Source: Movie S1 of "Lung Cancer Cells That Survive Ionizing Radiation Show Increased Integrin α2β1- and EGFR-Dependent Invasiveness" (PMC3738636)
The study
The authors work with human lung adenocarcinoma A549 cells, comparing a subclone (P cells) with cells derived from it that survived 10 Gy of ionizing radiation (IR cells). They culture the cells in three-dimensional collagen type I gel and test what integrins and growth factor receptor signalling do in cell shape and movement.

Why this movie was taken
It is the negative control for a knockdown of the integrin α2 subunit, which is shown in a separate movie. The cells are IR cells transfected with an siRNA against Azami Green (siAG), used as the negative control siRNA. They were transfected on a dish, moved 24 h later into a collagen 'gel-sand' (cells plated on a lower gel layer, then covered by an upper one), and kept there for 24 h before filming. Single-panel, time-lapse phase contrast; no fluorescent marker. Filmed for 12 h in 288 frames, so about 2.5 min per frame (calculated; 1 s of video = 75 min). Frame width 650 µm, no scale bar.

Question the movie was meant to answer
How do control-transfected IR cells behave inside collagen gel over 12 h, in shape and in movement, as a baseline for the knockdown?

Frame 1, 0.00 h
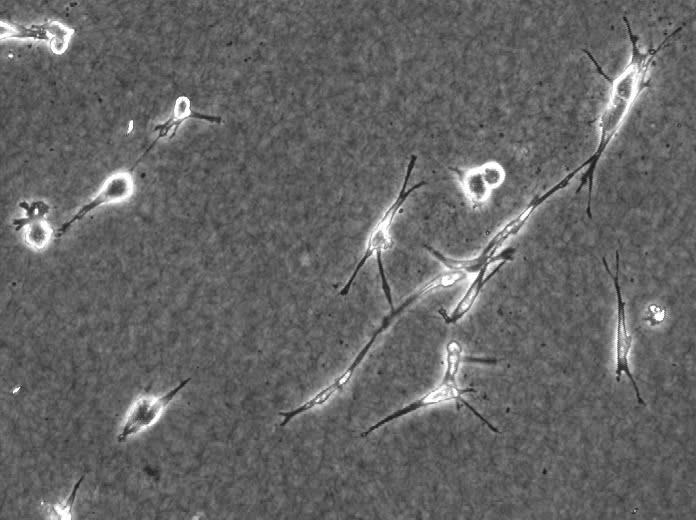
These control IR cells, A549 descendants that survived 10 Gy, are embedded in a fibrillar collagen I network. They can move only by gripping fibres, pulling on them, and squeezing through or remodelling the pores. In mesenchymal cells generally, actin polymerisation pushes protrusions along fibres, collagen-binding integrins such as α2β1 link fibres to the cytoskeleton, and myosin II contraction pulls the body forward and frees the rear. The siAG siRNA should leave α2 intact, so this movie sets the baseline of shape and movement against which loss of α2 will be judged.

After a day in gel, most cells have already adopted an elongated, mesenchymal-like form: narrow bodies carry long, often forked processes, and the isolated spindle cell on the right spans roughly 140 µm. Such thin, straight arms suggest adhesion and tension along fibres, though phase contrast shows neither integrins nor force. Several cells lie end to end or overlapping in a strand nearly 400 µm long, perhaps sharing a track of aligned collagen; cell boundaries there are unclear. A few cells are rounder, including a bright pair that could be a recent division, loosely attached cells or dying ones. One frame cannot show which cells are migrating, or which protrusions lead.

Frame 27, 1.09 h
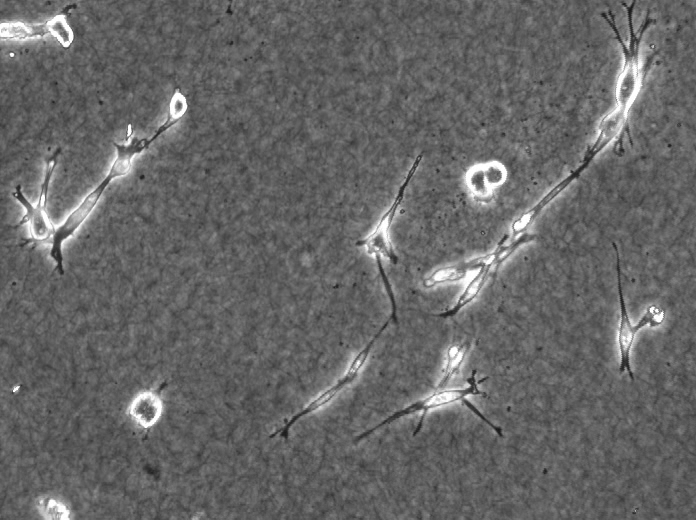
One control IR cell probably divides here, while its neighbours remodel protrusions within tens of minutes and most bodies travel little. The pear-shaped cell on the left loses the thin thread linking it to its upper neighbour by 0.25 h and rounds up. It lengthens across its old axis at 0.33 h and is cleft into two lobes by 0.42 h. That speed, from one large round body to two smaller ones, fits actomyosin furrowing in cytokinesis, although no DNA label shows chromosomes. One daughter flows into the surviving process; the other stays round, then pushes out a protrusion by about 0.84 h. By 1.09 h the pair spans about 140 µm, joined by a narrowing bridge, so division need not stop cells from regaining collagen quickly.

The lower left neighbour extends stubby processes into long arms, whereas the spindle cell below them withdraws both arms and rounds, either detaching or preparing to divide. The long strand parts between 0.92 and 1.09 h, showing at least one junction between separate cells; such sudden release suggests tension, though recoil force is unmeasured. The isolated right-hand cell grows a side branch to the bright rounded body beside it.

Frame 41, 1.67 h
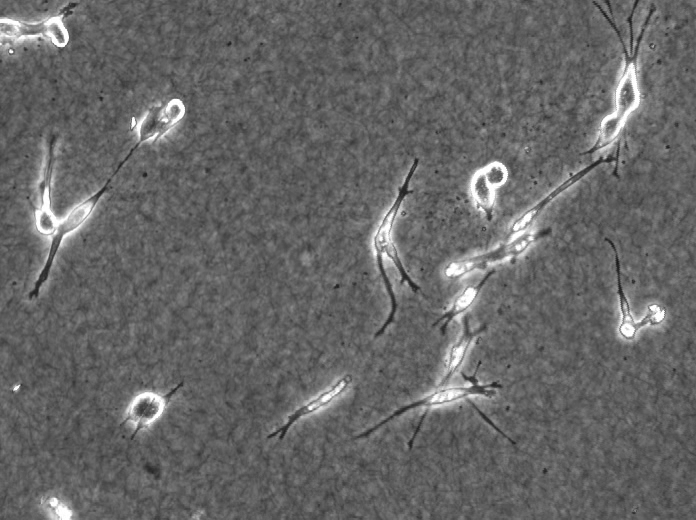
Contacts between these control IR cells now break in several places, and the freed cells contract towards whichever end still grips collagen. The two central cells joined end to end part between 1.30 and 1.38 h. The lower cell pulls in tens of micrometres of process within about 5 min while its far tip stays put, so the process was probably under myosin-driven tension when its hold gave way.

On the left, the two bodies from the probable division crawl apart, each building its own front. The upper shifts about 45 µm to press against the round neighbour; the lower barely moves, extending its opposite arm. The bridge between them thins to a thread with darker knots, as an intercellular bridge would, stretched by their opposite pulls.

The isolated right-hand cell loses its lower process and rounds up by about 1.5 h, keeping its upper arm. The bright pair's lower member elongates and sprouts a small protrusion, which argues that it is alive. The earlier rounded cell puts out spikes but shows no cleavage.

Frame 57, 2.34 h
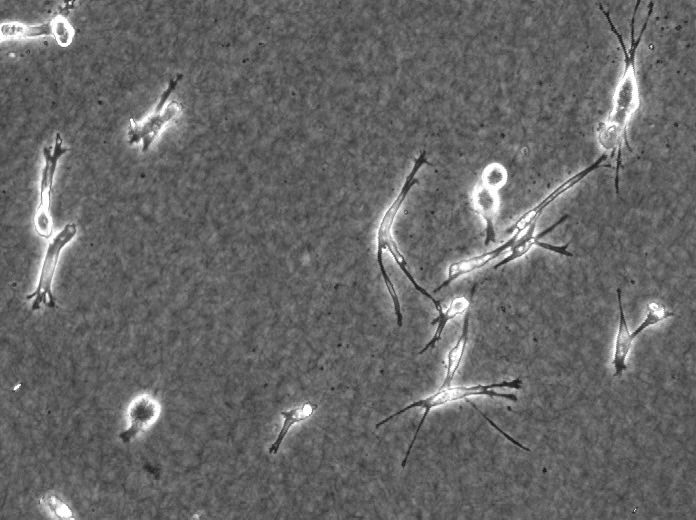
The control IR cells switch which end is leading: a new process takes hold at one end, then the old one lets go. The isolated right-hand cell shows this best. By 2.01 h it has flattened and pushed a protrusion out of its blunt lower end; only between 2.22 and 2.34 h does its old upper arm withdraw by roughly 40 µm, probably because adhesion yields to contraction.

On the left, the thread between the two daughters breaks between 1.67 and 1.76 h, about 1.3 h after cleavage, completing their separation. In human fibroblasts, traction by adherent daughters can itself drive abscission [PMC5823655], and their opposite pulls would allow that here. The lower daughter then snaps back its opposite arm within minutes and regrows it with a splayed tip, so one lost anchor may unbalance the other. The lower spindle cell pulls in one end towards its forked process, while a strand cell sprouts two branches into open gel.

The round cell trades its spikes for one blunt process without cleaving, making mitosis unlikely. In the upper right cell, a lower lobe suddenly loses its bright halo after 2.22 h; flattening or local membrane damage could explain it.

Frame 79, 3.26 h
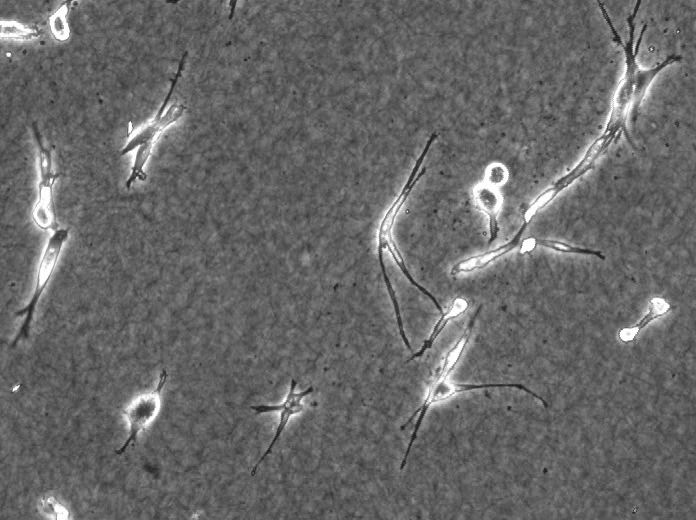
The control IR cells follow both empty collagen and each other, while anchorage still fails often. The upper right cell's lower lobe sends out a broad process by 2.51 h. By 3.26 h it has stretched into a narrow body lying along the strand cell's arm and joining the two groups. This rules out the damage I suggested; it is probably a separate living cell guided by aligned fibres or by its neighbour's surface.

The right-hand cell's switch of ends does not last: its upper arm is gone by 2.51 h, and the new lower process also withdraws by 2.80 h. Its side branch alone holds, and the body starts to move into it. The lobe at the far end roughly doubles in area while the original lobe shrinks by about a third, so contraction probably drives the cell towards its last anchor.

Elsewhere, the branched strand cell drops one branch by 3.09 h, and part of its body appears to enter the surviving, longer one. The lower spindle cell becomes star-shaped from about 2.80 h, whereas the lower central cell prunes several processes. The round cell gains an opposite process by 2.51 h, further weakening the case for mitosis.

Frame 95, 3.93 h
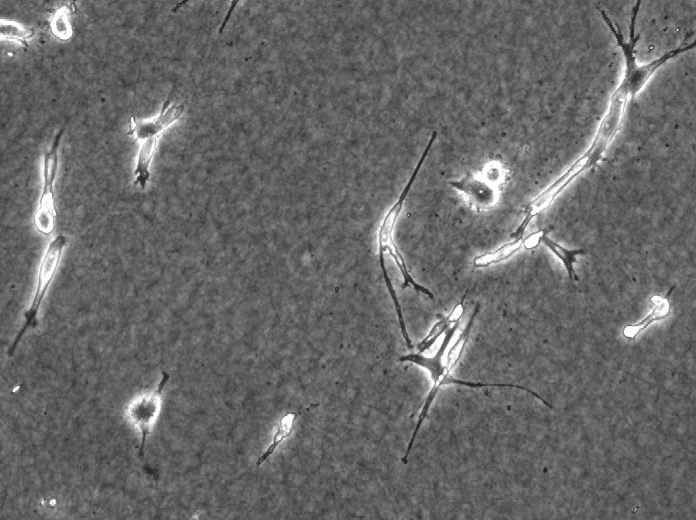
Grip and contact remain temporary in these control IR cells, and losing an anchor often prompts the cell to re-aim rather than stop. The lower member of the rounded pair withdraws its downward process by 3.60 h, then flattens and pushes a new one out sideways by 3.93 h. The strand cell likewise shortens its rightward arm and regrows a splayed tip pointing downwards. Probably actin assembly restarts at a fresh site once adhesion fails.

The star-shaped cell pulls in most of its arms between 3.47 and 3.60 h, leaving a compact spindle. Such fast, many-sided collapse fits contraction outrunning adhesion, so having many arms does not guarantee hold.

The bridge I described between the upper right group and the strand cell parts by 3.60 h, but the upper cell's tip reaches back and touches the strand cell again by about 3.85 h. Near the centre, a broad, pointed protrusion spreads by 3.60 h between the two lower cells, apparently from the lower one, and persists. The V-shaped cell above frees one arm from that cluster only after 3.80 h.

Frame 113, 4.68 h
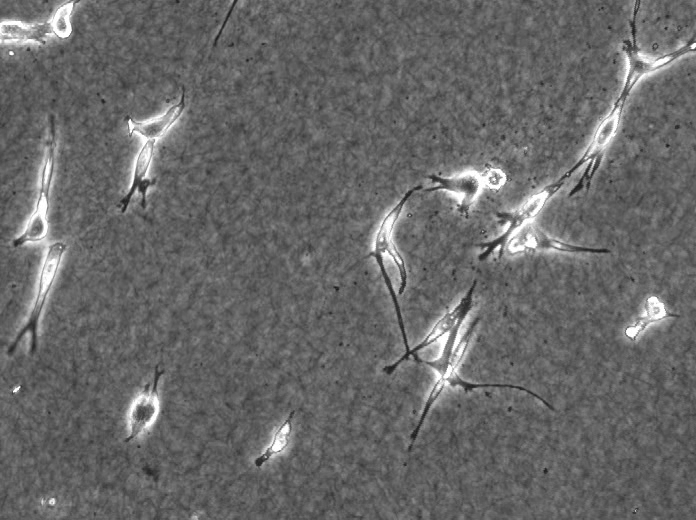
These control IR cells can advance along a neighbour rather than merely pull away when they meet. The lower cell of the upper right strand, already touching the strand cell again, gathers into a compact body and by 4.68 h has pushed a splayed front roughly 40 µm further. It runs alongside the strand cell's arm, which shortens by about 30 µm over the same interval. A shared track of aligned collagen or the neighbour's surface could guide it; phase contrast cannot tell. Behind it the strand thins to a thread, supporting two separate cells, and the upper one sends out a forked branch.

The strand cell meanwhile prunes its splayed tip into one longer arm by 4.31 h, probably keeping the best-anchored branch.

The V-shaped cell retracts its upper arm about 45 µm between 4.18 and 4.31 h, then touches the spreading member of the rounded pair by 4.56 h. That cell's partner stays round and grows rough-edged, perhaps blebbing or dying.

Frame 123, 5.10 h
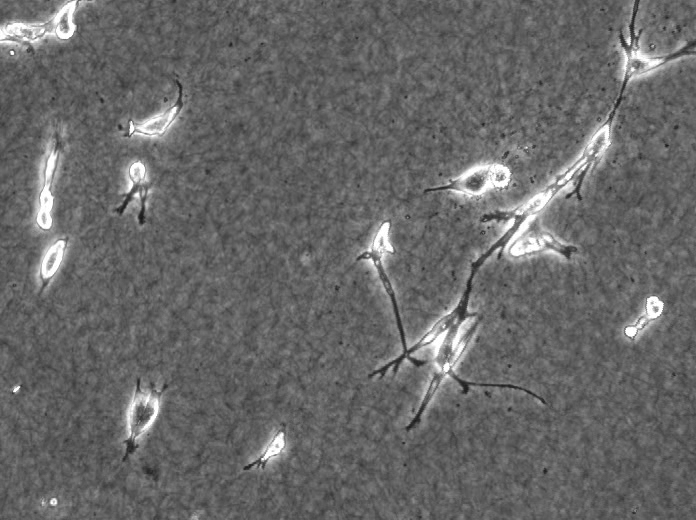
The control IR cells gain a new contact by directed extension, while others lose theirs. The lower cell of the upper right strand condenses its splayed front into one main process, keeping a side branch. It advances roughly 15 µm towards the almost stationary protrusion from the central cluster and joins it between 4.98 and 5.02 h. A shared fibre track, perhaps aligned by the cells' own pulling, could guide such a meeting, though whether a junction forms is unseen.

The V-shaped cell loses its hold beside the rounded pair and draws in both that upper arm and the shorter of its two lower arms, mostly after 4.89 h. Its body brightens and a swelling enters the long lower arm, whose far end holds: contraction probably drives the cell towards its surviving anchor. The upper left pair likewise parts after 5.02 h, the lower cell rounding towards its forked feet. The far-left lower cell withdraws its forked arm within about 20 min.

The former round cell now bears processes at both ends without cleaving.

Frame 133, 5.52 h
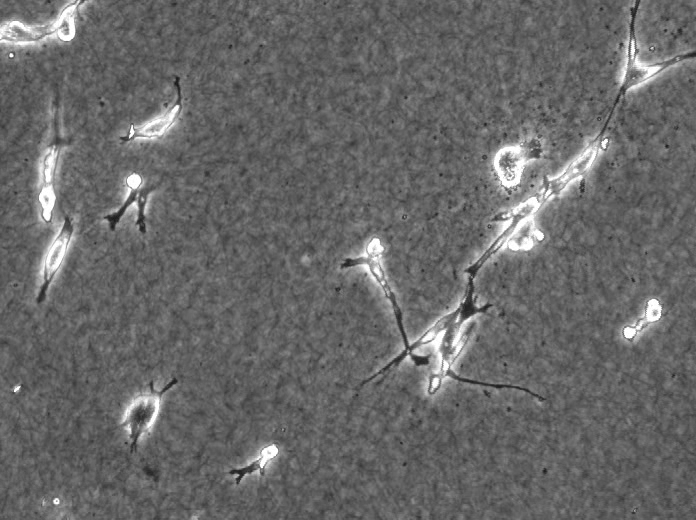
Retraction and re-anchoring continue in parallel in the control IR cells, so contraction of one cell is local rather than a collapse of the whole population. The spread member of the rounded pair withdraws its process between 5.23 and 5.39 h and rounds up, while a ragged, granular extension appears on the opposite side among scattered debris. Its partner's outline is lost by 5.52 h. The partner may be dying and being engulfed, or the two may simply overlap; phase contrast cannot decide.

The cell beneath the strand pulls in its arm, about 30 µm, mostly after 5.31 h, leaving a lobed, bleb-like body, as expected if contraction outruns adhesion. The central cluster loses its downward process similarly, yet its long sideways arm holds. Its recent contact with the strand survives but narrows.

Meanwhile the far-left lower cell regrows arms at both ends, first the upper by 5.31 h, and the V-shaped cell extends a side process roughly 15 µm, probably by renewed actin assembly.

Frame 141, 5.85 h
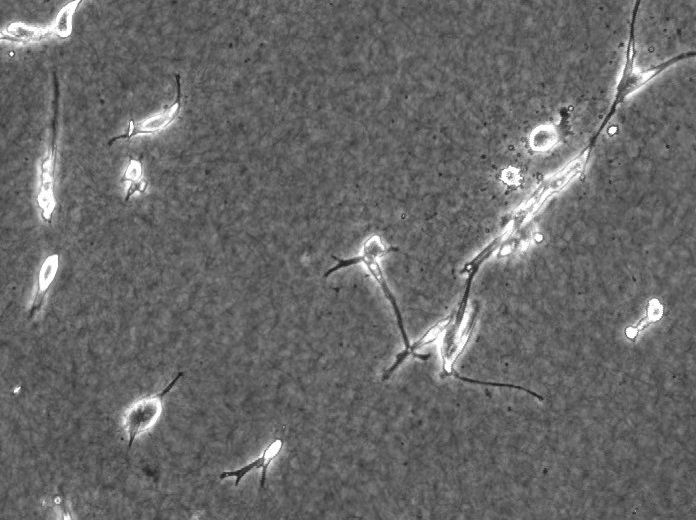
The control IR cells keep swapping anchors, and the rounded pair proves not to be an engulfment. Between 5.56 and 5.69 h it resolves into a smooth round cell, which shifts away by tens of micrometres, and a smaller, ragged body that stays put. Overlap had hidden the partner: the smooth cell has moved across it, towards its own granular extension. The ragged body may be blebbing or dying; phase contrast carries no death marker.

The upper left forked cell shows stepwise detachment: one foot goes by about 5.69 h, the other by 5.81 h, leaving a compact body, perhaps because the last foot had to bear the whole contractile load.

The central cluster's broad protrusion narrows abruptly after 5.64 h, dropping its side branch. Its link to the strand thins, then thickens by 5.69 h and holds, so tension may favour the arm that is attached. The V-shaped cell meanwhile lengthens its side process, forks it and adds an opposite spike, while the far-left lower cell loses its upper arm.

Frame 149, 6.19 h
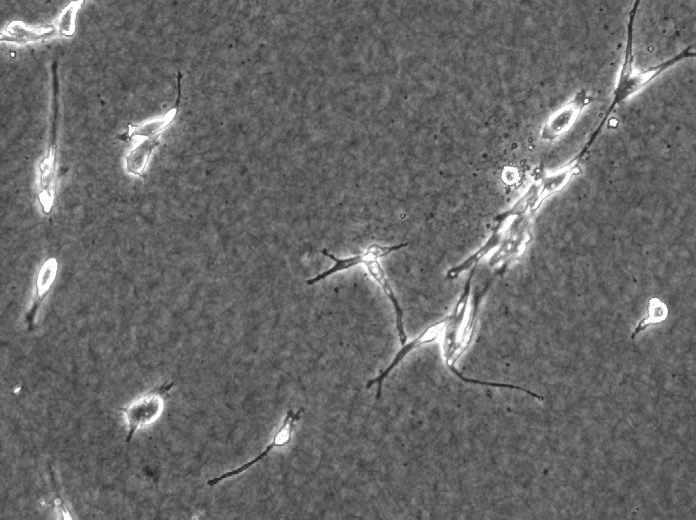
The control IR cells complete two moves that often failed earlier: a body follows its protrusion, and a lost anchor is replaced at the opposite end. The smooth round cell flows roughly 25 µm towards the dark process it had extended and elongates along it, so that process probably gripped collagen well enough to bear contraction. At far right, a slower transfer ends: the shrinking lower lobe empties into the upper one between 6.02 and 6.10 h, putting the whole body where the neighbouring rounded body lay. Whether that body was engulfed or overlapped is unseen. The lower spindle cell drops one prong of its fork by 5.98 h, pushes out a ruffled front at its blunt end by 6.02 h and lengthens the remaining arm, becoming bipolar over about 105 µm.

The strand cell's tip slides about 15 µm past the central cluster's arm, and a gap opens by 6.19 h. This weakens my suggestion that tension was favouring that link. The lobed cell beneath the strand spreads, so its lobes did not signal death.

The upper left compact cell regains its neighbour by 6.15 h, while the V-shaped cell's upper arms lengthen, its body flattens and its lower tip draws back slightly.

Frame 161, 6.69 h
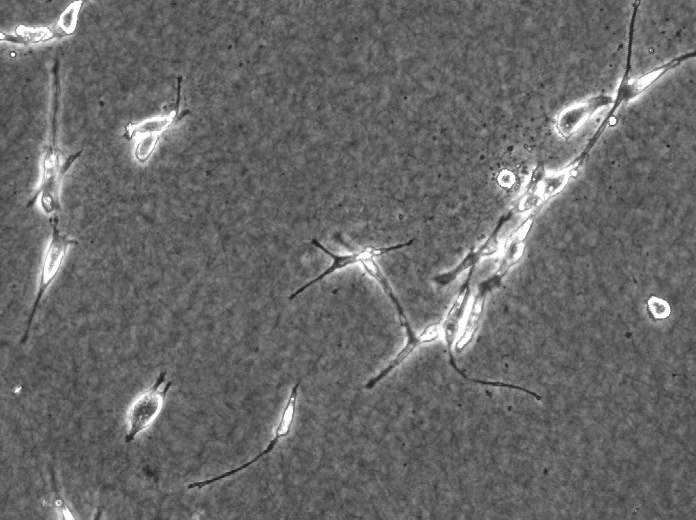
The control IR cells mostly re-anchor over this half hour, building protrusions at both ends before their bodies shift. The lower spindle cell lengthens its long arm by about 18 µm, refines its ruffled front into a thin point, and moves its body roughly 18 µm towards that front. Probably actin extends both ends while myosin II draws the body towards the firmer new grip. The far-left lower cell likewise advances its body about 15 µm upwards as it regrows an upper front; the cell above flattens, sends out side spikes and nearly meets it.

The smooth cell reaches the upper right strand by about 6.44 h, then its link stretches into a dark neck while its body hardly advances, so contact has not yet pulled it in. The V-shaped cell's lower tip retreats by 6.36 h but regains the central cluster's arm by about 6.52 h. The lobed cell beneath the strand sends a broad, ragged foot towards that cluster from 6.44 h.

The far-right cell instead withdraws its last process and is completely round by 6.69 h.

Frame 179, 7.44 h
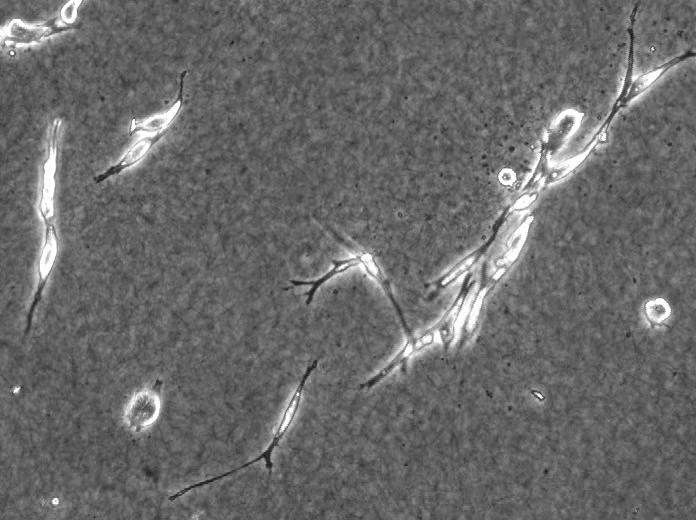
The control IR cells now show grip failing in two ways: an anchor lets go, or the process itself tears. Between 6.82 and 6.94 h the central cluster loses the sideways arm that had held for hours, roughly 100 µm long. A small refractile fragment stays near its former tip through 7.44 h. Probably the tip's adhesion to collagen outlasted the thin process, as when other migrating cells leave pieces of membrane and integrin behind.

The smooth cell releases its anchor in order: from about 7.19 h it pushes a ragged front from its free end to the strand cell's spike, and only after 7.32 h does its old neck let go.

The far-left upper cell withdraws about 50 µm of arm after 6.94 h, then narrows in line with its neighbour. The upper left compact cell regrows a downward process, and the lower spindle cell lengthens at both ends and adds a spur. The V-shaped cell drops its right arm after 7.32 h, while the former round cell rounds again, so mitosis cannot be excluded.

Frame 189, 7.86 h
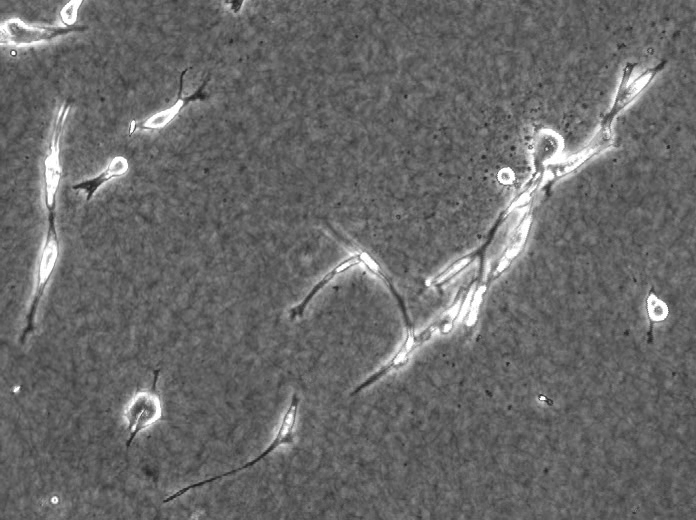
The control IR cells use release productively here: after breaking contact, a cell can advance rather than merely recoil. The lower cell of the upper left pair parts from its partner between 7.57 and 7.65 h, then rounds at the freed rear while its opposite front splays and extends. Front and body each advance about 20 µm, probably because actin builds new grip ahead while contraction brings up the rear. Its partner sprouts a second, branched process from its far end.

The smooth cell follows the same logic: with its neck gone, its body moves roughly 25 µm into the strand, mostly after 7.74 h. By contrast, the uppermost strand cell loses most of one long arm, in abrupt steps including one after 7.74 h, and the lower spindle draws back its upper arm about 35 µm while its long arm holds.

The fully round far-right cell regrows processes at both poles from about 7.65 h. The lower left cell likewise re-elongates without cleaving, so the mitosis I had reopened again looks unlikely.

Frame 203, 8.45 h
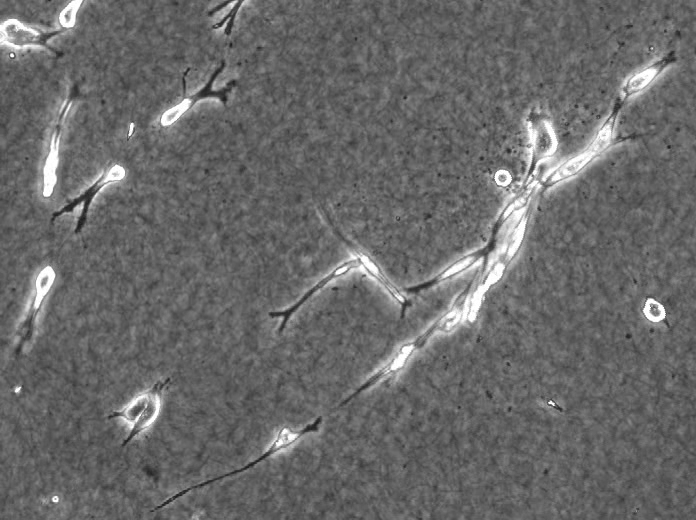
The control IR cells polarise after losing contact: the freed end becomes a blunt rear while the opposite end stays anchored or builds a new front. The far-left pair parts between 7.94 and 8.07 h. Both cells shorten at the broken end, and the lower body moves about 25 µm towards its surviving arm, as contraction against a one-sided anchor would predict.

The upper left pair moves further apart. The upper cell withdraws its rear roughly 25 µm while its opposite end spreads into a broad, branched front, so release behind and protrusion ahead go together. The lower cell lengthens two prongs by about 30 µm while its body hardly moves, so protrusion and body transport are separable steps.

The strand cell's spike reaches the V-shaped cell's arm by 8.15 h; that arm then drops its hold on the central cluster by 8.24 h. The lower spindle loses its upper arm, then regrows a front towards that cluster. The far-right cell's regrown processes fail, and it rounds again.

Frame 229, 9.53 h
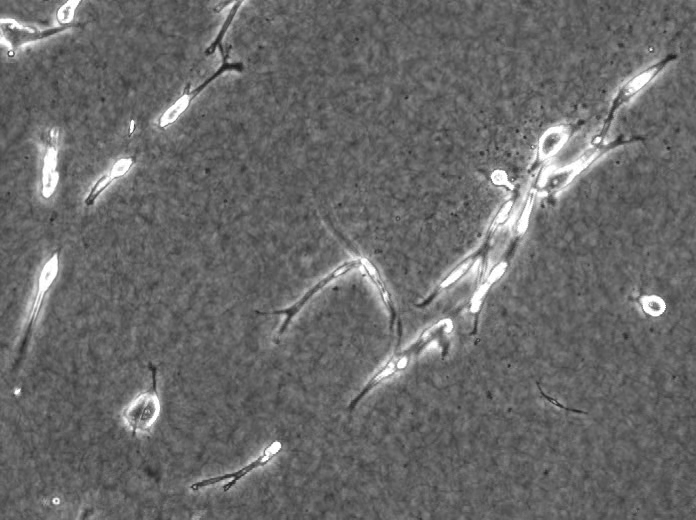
The control IR cells lose several shared holds at once, mostly between 9.16 and 9.37 h. The lower spindle cell joins the central cluster by 8.82 h but parts soon after 9.16 h. It then loses its upper front and shortens its long arm by about 45 µm while its body hardly moves, as if release at one end overloaded the other. The cluster's opposite end breaks from the strand and curls back; the strand cell beside the gap sends a new process downward. The V-shaped cell's arm swaps partners, losing the strand cell's spike and regaining the cluster by about 8.99 h.

The fragment left when the cluster's arm tore is not inert, as I implied: it grows thin processes from both ends, spanning roughly 50 µm. Enucleated cells elsewhere can still polarise and migrate on surfaces [PMC7500557]; an out-of-plane cell is also possible. The small ragged body extends a short process towards the strand from about 9.2 h, so it is probably alive and had been blebbing.

The upper left cell prunes its splayed front into one arm, meeting its upper neighbour's extending process by 9.37 h. Its former partner pulls in about 30 µm of its long prong between 9.28 and 9.37 h, while the far-left upper cell withdraws about 40 µm.

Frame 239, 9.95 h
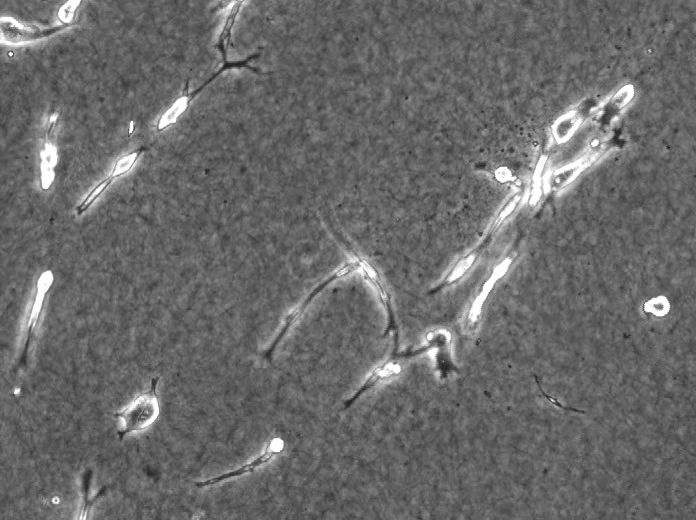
The control IR cells in the upper right strand lose grip at several points within about 10 min, between 9.74 and 9.87 h. The strand parts mid-length first; the cell just below the new gap then loses the downward process noted earlier, leaving a smooth, isolated spindle. The uppermost cell releases its outer arm, withdrawing that end about 30 µm in the first 5 min and nearly 50 µm by 9.95 h, and bringing its body about 20 µm closer to the strand. Its inner process shortens into a broad foot, and its neighbour's outer arm becomes stubby by 9.87 h. Tension passed along the strand could link these failures, though coincidence remains possible.

Elsewhere, cells consolidate. The small ragged body adds a second process on its opposite side, a further sign of life. The V-shaped cell and lower spindle each prune a fork to one arm, the V-shaped cell's reaching further into the gel. The upper left pair's lower cell lengthens at both ends. The central cluster stretches to a dark thread between two compact bodies, suggesting two cells, while the curled one spreads a ruffled foot. A forked process grows into view at lower left.

